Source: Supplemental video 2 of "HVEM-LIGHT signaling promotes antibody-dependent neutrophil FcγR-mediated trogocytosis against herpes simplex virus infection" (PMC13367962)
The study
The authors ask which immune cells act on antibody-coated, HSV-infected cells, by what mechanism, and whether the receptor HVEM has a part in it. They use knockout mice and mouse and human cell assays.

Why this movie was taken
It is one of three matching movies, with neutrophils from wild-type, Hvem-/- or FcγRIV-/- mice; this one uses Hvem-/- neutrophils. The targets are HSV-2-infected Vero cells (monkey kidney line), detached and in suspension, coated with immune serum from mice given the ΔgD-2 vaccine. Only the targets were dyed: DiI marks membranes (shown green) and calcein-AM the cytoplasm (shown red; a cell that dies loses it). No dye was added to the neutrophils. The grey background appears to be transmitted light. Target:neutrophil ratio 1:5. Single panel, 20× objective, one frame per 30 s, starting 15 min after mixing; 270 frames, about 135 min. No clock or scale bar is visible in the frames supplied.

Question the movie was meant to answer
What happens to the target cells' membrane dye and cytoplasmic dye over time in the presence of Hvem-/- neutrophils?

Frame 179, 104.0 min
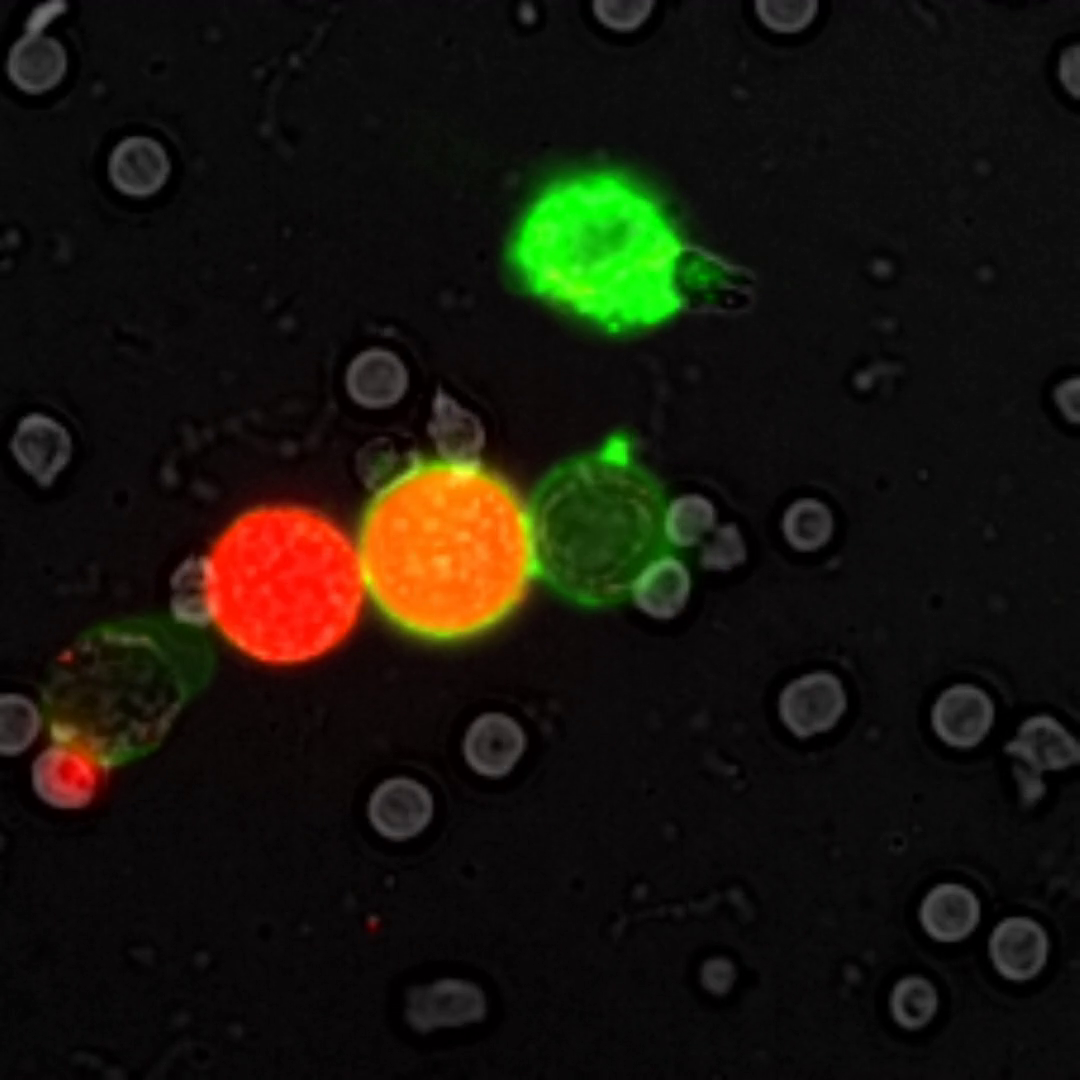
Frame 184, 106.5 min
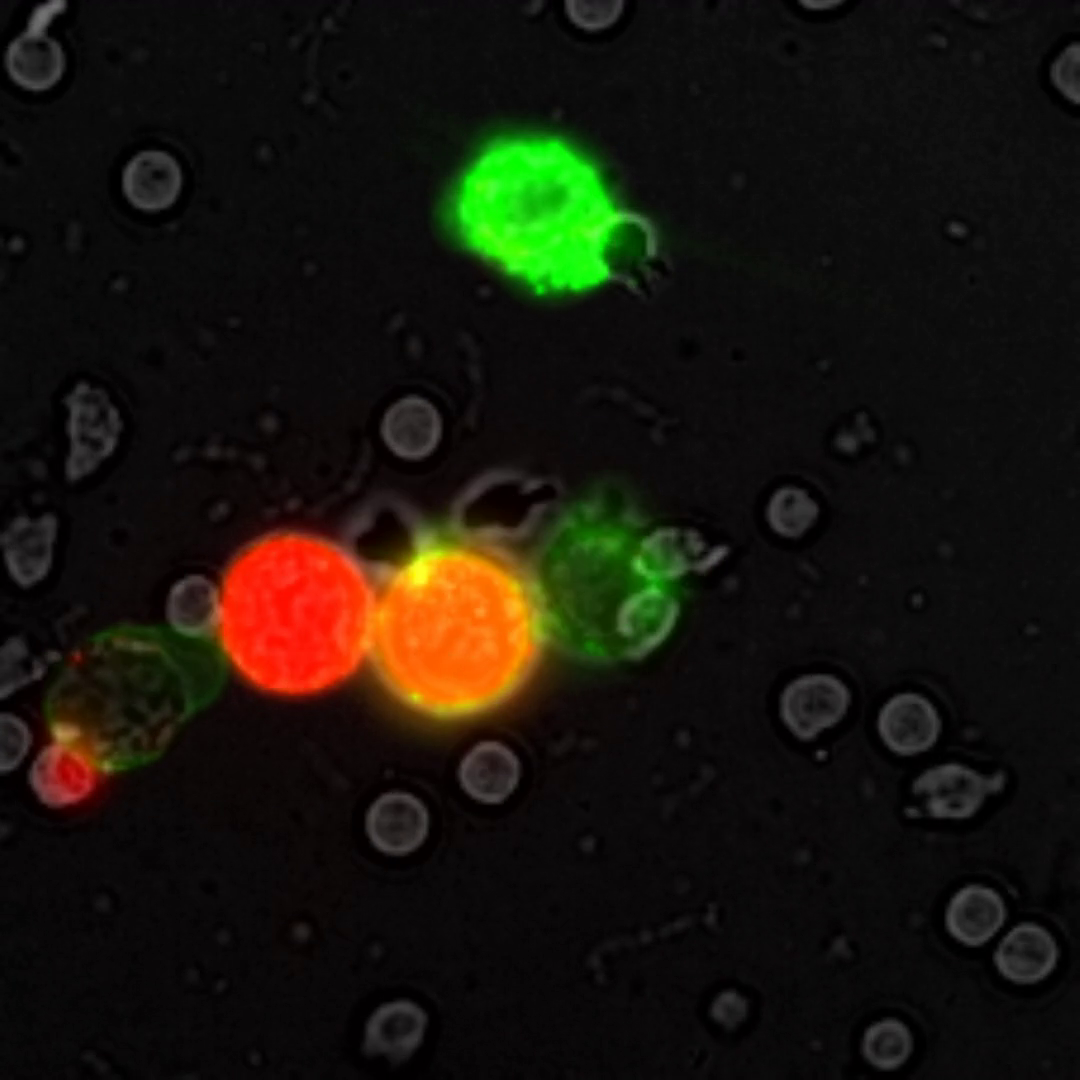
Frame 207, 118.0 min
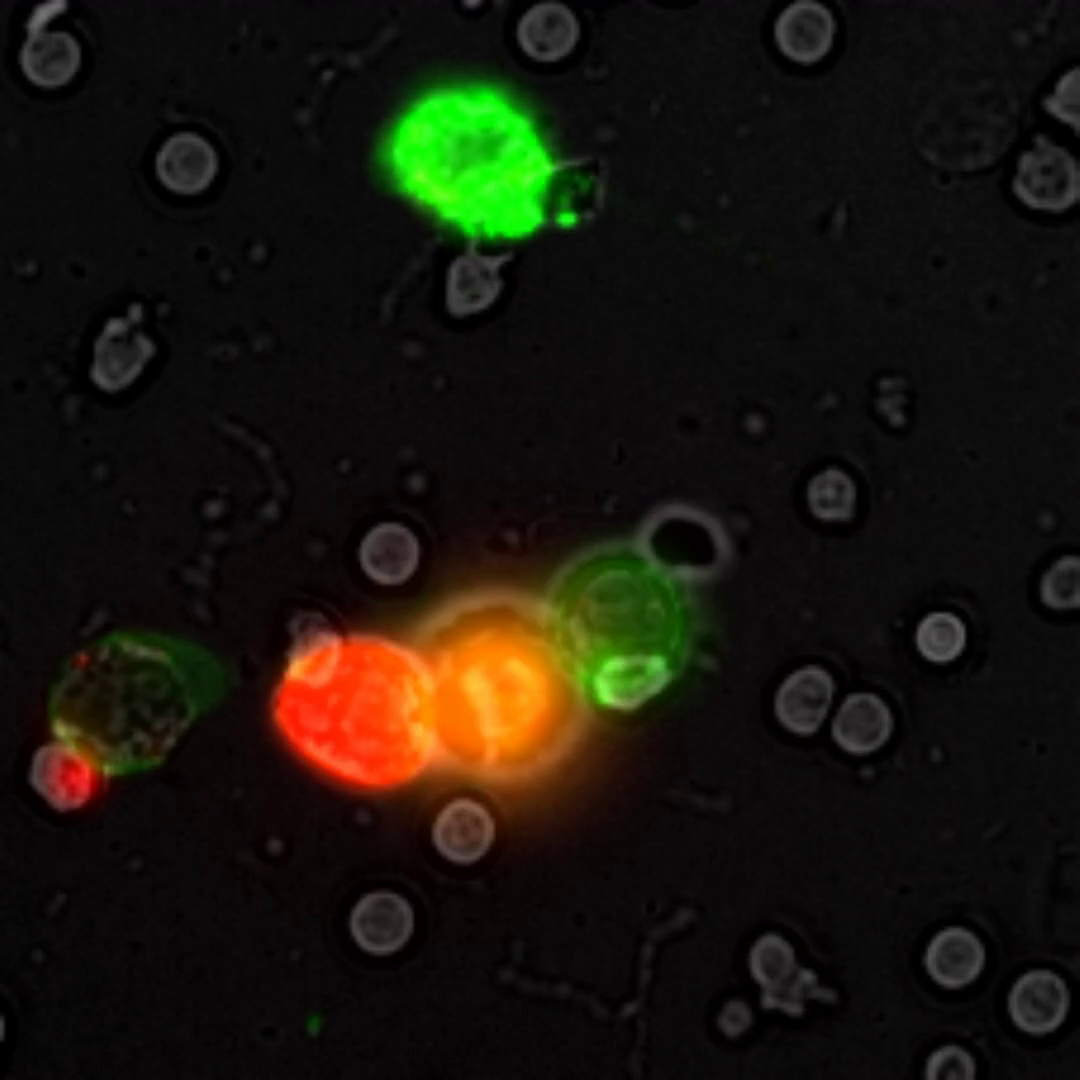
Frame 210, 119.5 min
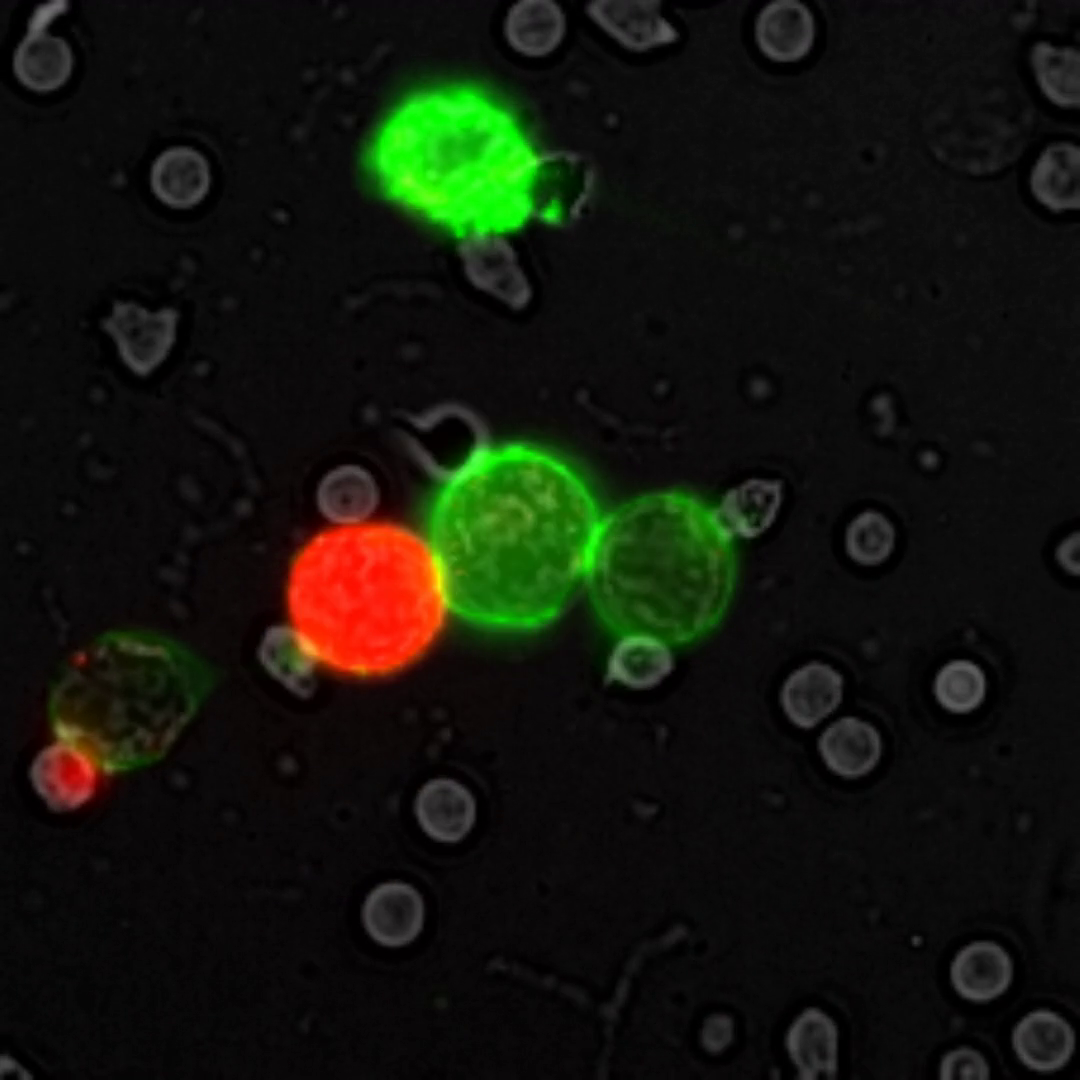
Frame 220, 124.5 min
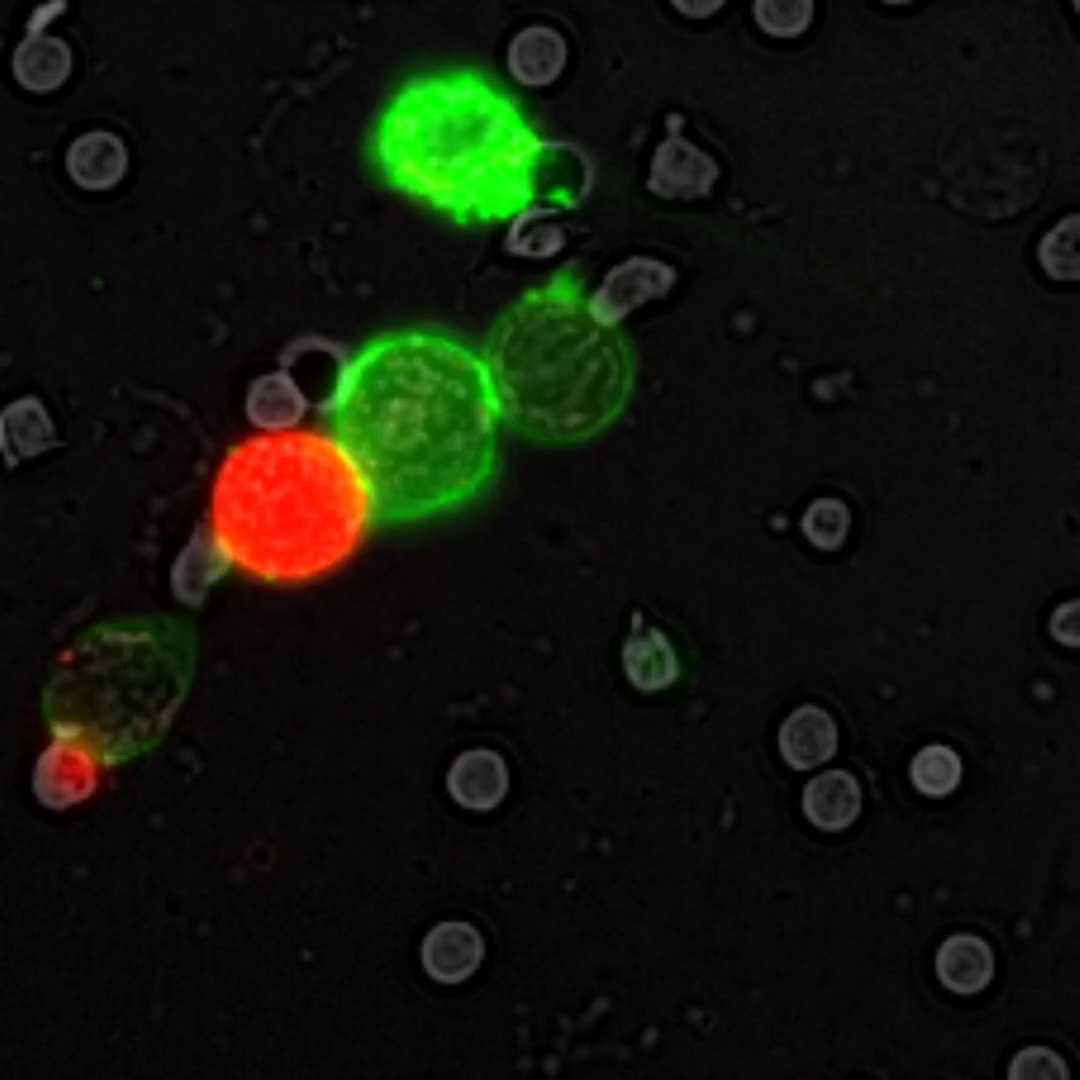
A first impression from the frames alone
Membrane is drawn out of a target while it is still sealed, minutes before sudden permeabilisation. Seen: a DiI-rich cone stands between two neutrophils from about 107 to 115.5 min with calcein still strong, faint DiI specks lie outside the rim at 113 to 114 min, and calcein disappears between 118 and 118.5 min. The order fits membrane extraction that the target tolerates until a threshold is passed, rather than a leak that grows with each bite. It also indicates that neutrophil HVEM is not strictly needed for the sequence. The causal link is inferred, because the target was out of focus at rupture and this is a single event.

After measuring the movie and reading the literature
Infected cell bursts suddenly; earlier membrane bump ambiguous
One virus-infected cell in contact with antibody-guided neutrophils kept its internal dye and then lost it within 30 seconds, but the membrane "cone" seen beforehand is about as tall and bright as a bump the cell already carried, so the film does not show that pulling on the membrane caused the burst.

The tests that would decide the claim could not be run: there is no movie without neutrophils, calcein is clipped, and only one target ruptures in this movie. What follows is one event.

The first reader proposed that Hvem-/- neutrophils pull membrane out of a sealed infected cell as a cone, and that the cell then fails at a threshold.

The sudden failure is real in that target. Calcein falls from full display level to near background between frames 207 and 208, and the cell is green when back in focus at frame 210. More than half its pixels are clipped beforehand, so "sealed" cannot be read from the interior. The unclipped glow around it shows no decline, which argues against a large earlier leak but not a moderate one. The other calcein-positive target survives with neutrophils attached.

The cone is visible but is weak evidence for extraction. The same target carries a bright DiI bump from the first frame. At frames 101-142 that bump stands 7-15 px high; at 182-193 the cone stands 6-16 px, with no higher peak DiI. In frames 197-203, before rupture, the height there is only 1-3 px. Figure 5D shows the earlier bump with no neutrophil on it. A caution: a neutrophil lies beside it in the opening frames, and filming began 15 minutes after mixing, so it is not a proven neutrophil-free baseline. The cluster spins at frames 145-170, so bump and cone cannot be linked.

For real extraction, two single-frame DiI puncta appear at the contacting neutrophils at 113 and 114 min, without red excess. They could also come from the neighbouring dead cell, which gives DiI to neutrophils nearby.

In the other movies, 1 of 1 wild-type target loses calcein within one frame interval, with no growing rim bump. Both FcγRIV-/- targets keep calcein, though DiI nubs are present. These counts are too small to relate nubs to rupture.

The best reading is neutrophil-mediated lysis, later than in the wild-type movie, with a breach too quick for 30 s sampling; neutrophil cause is inferred. Spontaneous lysis remains open, especially as bulk assays found little calcein release with Hvem-/- neutrophils. The paper already states DiI sharing then calcein loss, delayed and smaller in Hvem-/-. Neutrophil bites minutes before breach are documented in Trichomonas, and membrane repair against trogoptosis is reviewed elsewhere. Little is left as new.

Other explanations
1. Real membrane extraction tolerated until a threshold (first reader): about 0.2. For: cone between neutrophils, two puncta while calcein is held, published bites minutes before death. Against: no taller or brighter than the earlier bump; sector height 1-3 px in frames 197-203; 0 of 1 wild-type ruptures preceded by a growing bump. A single breach gives the same trace, so one event cannot show a threshold.
2. Lysis from infection or handling, unrelated to neutrophils: about 0.2. For: several targets lack calcein in the opening frames; the second calcein-positive target survives with neutrophils attached; no movie without neutrophils was supplied. Against: 0 of 2 FcγRIV-/- targets lost calcein, and the paper's bulk assays show dependence on FcγRIV.
3. Optical artefact: dark-centred refractile neutrophils, defocus and clipping account for part of the late cone variability, but not for the calcein loss, which persists in focus at frame 210.
4. The puncta are debris, or dye from the neighbouring dead green cell, which gives DiI to neutrophils nearby. Not excluded.

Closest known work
Nearest: PMC5815619 (opened, passages). Human neutrophils take bites of Trichomonas minutes before propidium iodide entry; 96 deaths, usually 3-8 bites first. Same: surface material taken from a target before a membrane breach. Differs: parasite target, no HVEM. Left as new: at most one example of this order with Hvem-/- neutrophils, on a virus-infected cell, and the source paper already reports that order in general.
PMC9319280 (review, opened, passages): neutrophil trogoptosis of antibody-coated tumour cells, suggested mechanical rupture, and target membrane repair as resistance, which is the tolerance idea.
PMC13367962 (the source, opened).
PMC8616307 (opened, passages): amoebic trogocytosis, loosely related.
PMC12716991 and PMC12345268: search openings only.

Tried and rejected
Tests the claim needs and that could not be run: no-neutrophil control (no such movie), unclipped calcein, propidium iodide or calcium reporter, and many ruptures per genotype. Interior calcein as a leak measure: rejected, over half the pixels clipped. First green-spot detector: rejected, it missed the two specks visible by eye; the top-hat version recovered both. Bump height over all angles: rejected after frame 143, because touching neighbours give about 44 px. Automatic centre after frame 208: merged cells, not used. Red glow as the source of the specks: rejected. Corrected on re-check: the low cone readings run through frames 197-203, and the rise to 9-11 px is at 204-205, as focus is lost.

